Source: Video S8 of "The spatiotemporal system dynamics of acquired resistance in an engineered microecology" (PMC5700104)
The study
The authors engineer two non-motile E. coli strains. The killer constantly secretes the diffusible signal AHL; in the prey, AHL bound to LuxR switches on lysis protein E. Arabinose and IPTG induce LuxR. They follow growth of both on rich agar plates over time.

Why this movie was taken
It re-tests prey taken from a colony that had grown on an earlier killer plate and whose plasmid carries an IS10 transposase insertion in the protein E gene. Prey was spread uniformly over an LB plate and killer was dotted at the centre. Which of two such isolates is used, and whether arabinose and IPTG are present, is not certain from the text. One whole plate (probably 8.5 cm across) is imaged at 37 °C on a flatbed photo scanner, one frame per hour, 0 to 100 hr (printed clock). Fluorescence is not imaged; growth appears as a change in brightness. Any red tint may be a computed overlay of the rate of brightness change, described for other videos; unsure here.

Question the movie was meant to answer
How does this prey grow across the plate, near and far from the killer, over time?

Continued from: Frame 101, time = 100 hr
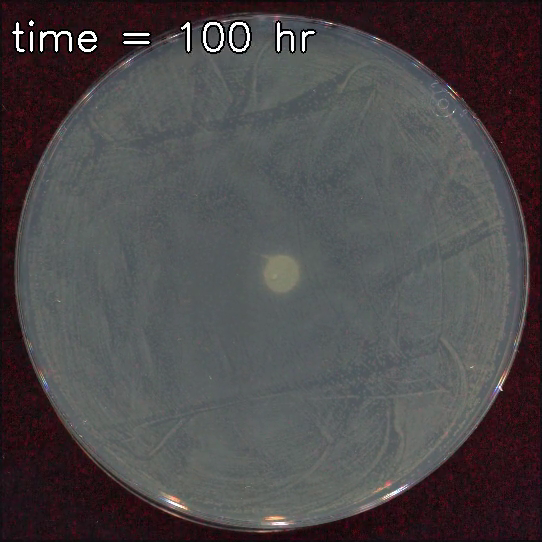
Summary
The killer constantly makes AHL, which diffuses through the agar. In original prey, AHL-bound LuxR switches on lysis protein E, which in other work blocks the cell-wall enzyme MraY [PMC11812184] and bursts growing cells. This prey carries IS10 in the E gene, so it probably senses AHL without making working E.

The killer became visible first (5-7 hr), as a disc about 6 mm wide, and prey followed at 8-10 hr, right up to the killer's edge. Resident cells then filled most thinly seeded gaps, nearly closing the lawn by 14 hr. Prey around the killer stalled first (14-17 hr), then most of the plate (18-21 hr), probably from nutrient exhaustion. After that the lawn brightened no more than bare agar. The killer did not arrest with it: its disc kept brightening, ever more slowly, until about 90 hr, long after its overlay signal had faded. Its edge moved out about half a millimetre at 14-20 hr and then stopped. Later overlay flickers, several of them also on the dish wall and background, were not matched by any jump in brightness.

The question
Prey grew over nearly the whole plate, both far from the killer and up to its edge, with no cleared halo at any time. Near the killer it started and stalled slightly earlier but gained about as much brightness as prey far away, and more within about 2 mm of the killer. The centre looks darker at the end because it was already darker at 0 hr.

The movie answers the growth question clearly (10-21 and 100 hr). A halo would have been seen: on a similar plate in this study (Video S9) the lawn is visibly thinned for a few millimetres around the central spot. Why it grew is answered only in part: growth beside the killer fits loss of E, but induction is uncertain and there is no sensitive prey on this plate.

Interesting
1. Prey stalled first around the killer, lopsidedly, out to about 1.5-2 cm. The stalled side is where prey appeared first, and a prey lawn without a killer (Video S3) also stalls from the middle outward, so early exhaustion may suffice. Equally early prey farther out stalled later, so competition or a mild AHL burden could still add to it. An AHL-null killer, a blank drop and viable counts by distance would separate these.

2. The killer thickened for days without widening. On the plate of Video S1, where the central spot is ringed by cleared agar, its radius grew from about 3.3 to 4.7 mm by 58 hr. Prey around the killer may therefore deny it the nutrients to spread, while by-products feed slow growth in height; pigment or drying could explain part of the brightening. I am confident of the brightening, less so of its cause. Measuring colony height and viable counts, with and without prey, would test this.

3. A fringe just outside the killer gained extra density at 15-20 hr beside stalled prey. It moved faster than non-motile colonies usually spread [PMC6411370], so bordering prey probably contributed, perhaps on killer by-products. Differently labelled strains and a killer without prey would show who grew.

